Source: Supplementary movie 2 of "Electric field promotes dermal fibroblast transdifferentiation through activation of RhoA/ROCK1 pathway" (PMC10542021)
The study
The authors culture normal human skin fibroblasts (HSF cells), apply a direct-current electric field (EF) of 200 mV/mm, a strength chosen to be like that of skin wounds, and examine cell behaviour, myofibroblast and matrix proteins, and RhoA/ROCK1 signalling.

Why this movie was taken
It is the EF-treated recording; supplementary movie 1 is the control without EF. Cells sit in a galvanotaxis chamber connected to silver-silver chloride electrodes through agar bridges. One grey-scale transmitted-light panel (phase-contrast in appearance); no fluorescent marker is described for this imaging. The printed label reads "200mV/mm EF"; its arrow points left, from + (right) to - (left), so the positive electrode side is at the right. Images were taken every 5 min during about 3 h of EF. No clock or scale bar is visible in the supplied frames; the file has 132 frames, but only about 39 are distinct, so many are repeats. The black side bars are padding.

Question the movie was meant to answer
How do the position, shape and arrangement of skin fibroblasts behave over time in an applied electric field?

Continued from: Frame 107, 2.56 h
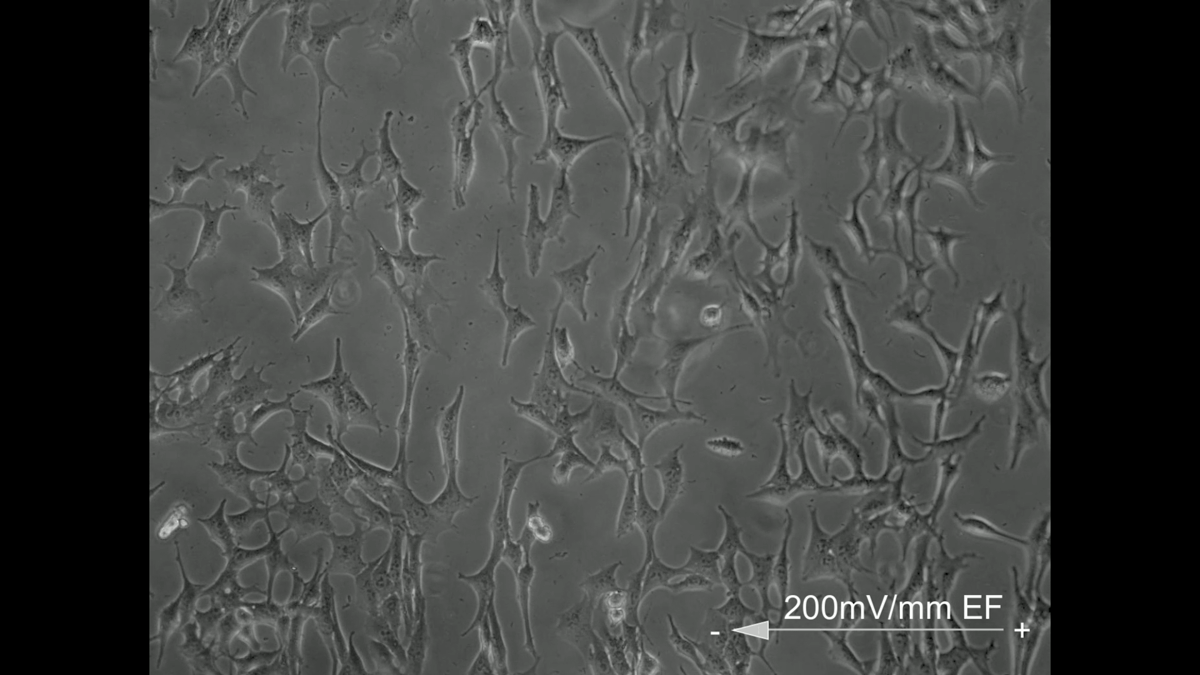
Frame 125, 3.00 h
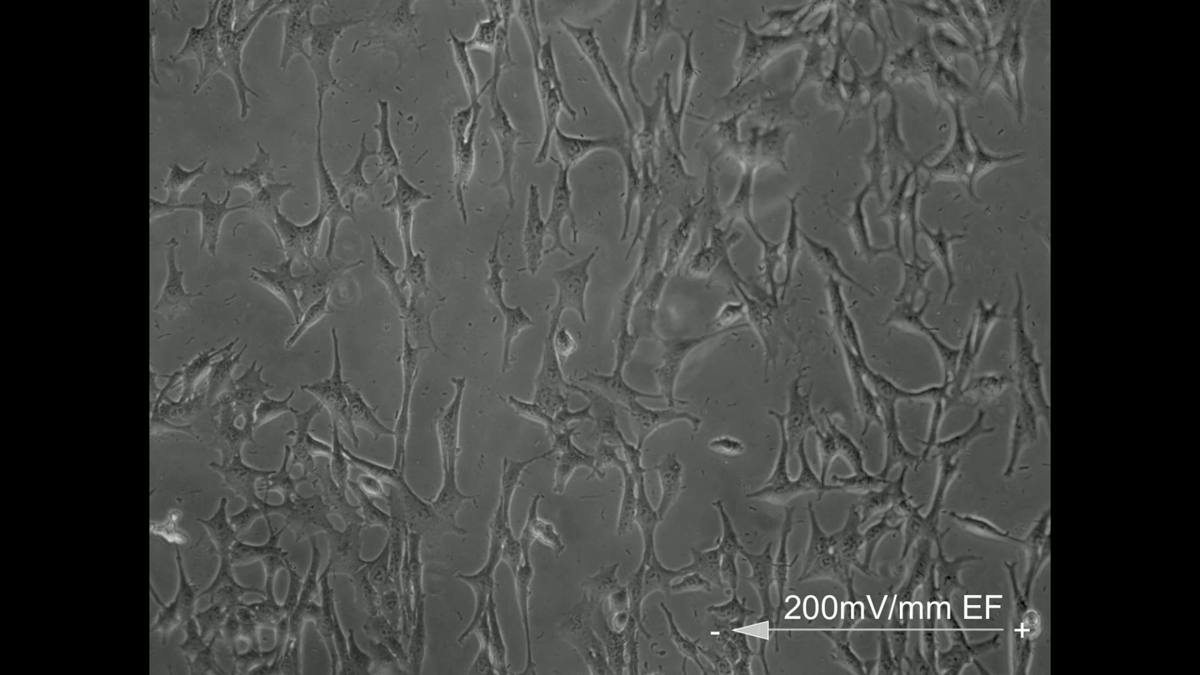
By the end of about 3 h of EF, the fibroblasts' across-field arrangement is at its strongest, while newly divided and late-settling cells are incorporated. The pair below the central network flattens and gains pointed edges, and the stacked pair farther below dims and broadens, so their daughters are probably regaining adhesion after mitosis. A fourth likely division occurs at the positive margin, where a cell that rounded by about 2.8 h becomes two stacked bodies between 2.90 and 3.00 h. The long-round cell beside the network finally spreads by 2.78 h, but toward a neighbour on its positive side, and the textured cell near the positive electrode stays flattened along the field, so alignment is not universal. On the negative side, a stellate cell grows an across-field process down into the cluster, while a spindle there abruptly shortens and brightens between 2.90 and 3.00 h.

Dark rods, probably bacteria, are now plentiful, some end to end in chains, so the culture is no longer only fibroblasts.

Relative to stuck debris, bodies have crept on average about 0.3 of a round cell's diameter toward the positive electrode since 0.05 h, with about four in five displaced that way; field-free control cells show almost none. Reshaping still dominates. Anisotropic adhesion and actomyosin tension probably underlie it; RhoA/ROCK1 is unseen here.

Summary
Skin fibroblasts set their shape by balancing actin-driven protrusion and integrin grip against actomyosin retraction. At 0.00 h spread cells had mixed axes among many round ones. Processes retracted and contacts broke by 0.05 h, then round cells spread widely by 0.31 h, so many were viable and settling. From about 0.58 h new long axes increasingly ran across the field. By 0.92 h cells were linking end to end into columns, which lengthened and lost side processes through 1.8 h, and alignment kept rising to 3.00 h. From about 1.8 h four rounded cells became pairs, best read as divisions with mixed axes, and some daughters respread. Relative to stuck debris, bodies crept slightly toward the positive electrode. Dark rods, most likely bacteria, multiplied from about 1.4 h. Probably, adhesions survive better at ends facing across the field while tension clears others; adhesions, tension and RhoA/ROCK1 were not visible.

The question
During EF exposure, the fibroblasts changed shape and arrangement far more than position. An edge-orientation index (0 for no bias) went from 0.07 along the field to 0.34 across it by 3.00 h, while the no-field control ended near 0. Alignment was incomplete: some cells stayed oblique or along the field. Most of the obvious shift toward the positive side, about 1.5 round-cell diameters and mainly before 0.6 h, is drift shared by debris. What remains is a real but small bias: about 0.3 of a diameter toward the positive electrode from 0.05 to 3.00 h, with about 80% of tracked positions displaced that way and almost none on average in the control. Both responses fit other work, in which dermal fibroblasts move toward the anode (PMC10349865) and bronchial fibroblasts also align perpendicular to the field (PMC10452584). The comparison supports an EF effect but does not prove it: there is one field of each, and the control is sparser and less well spread.

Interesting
First, alignment seems to arise by selective extension and retraction more than by whole-cell turning. The along-field cell that withdrew by about 1.35 h became an isolated lens and never realigned, suggesting that adhesion or contact helps a cell respond. Confidence is moderate, lower for the cause; compare sparse and dense cultures with adhesion imaging and ROCK inhibition.

Second, fibroblasts join end to end into columns, so neighbours might spread or stabilise alignment. The columns are clear, but cause and effect are not. Sever or block contacts, and measure whether isolated cells align as fast.

Third, rods between the cells rose from fewer than ten counted in open ground at 0.58 h to about forty at 3.00 h, some in chains, with no rise in the control. Bacterial contamination is the likeliest reading. Alignment began before they were common, so they are unlikely to have started it, but bacterial products could affect later behaviour or protein assays. Confidence is high for the increase, moderate for identity; stain or culture the medium and repeat with a clean chamber.

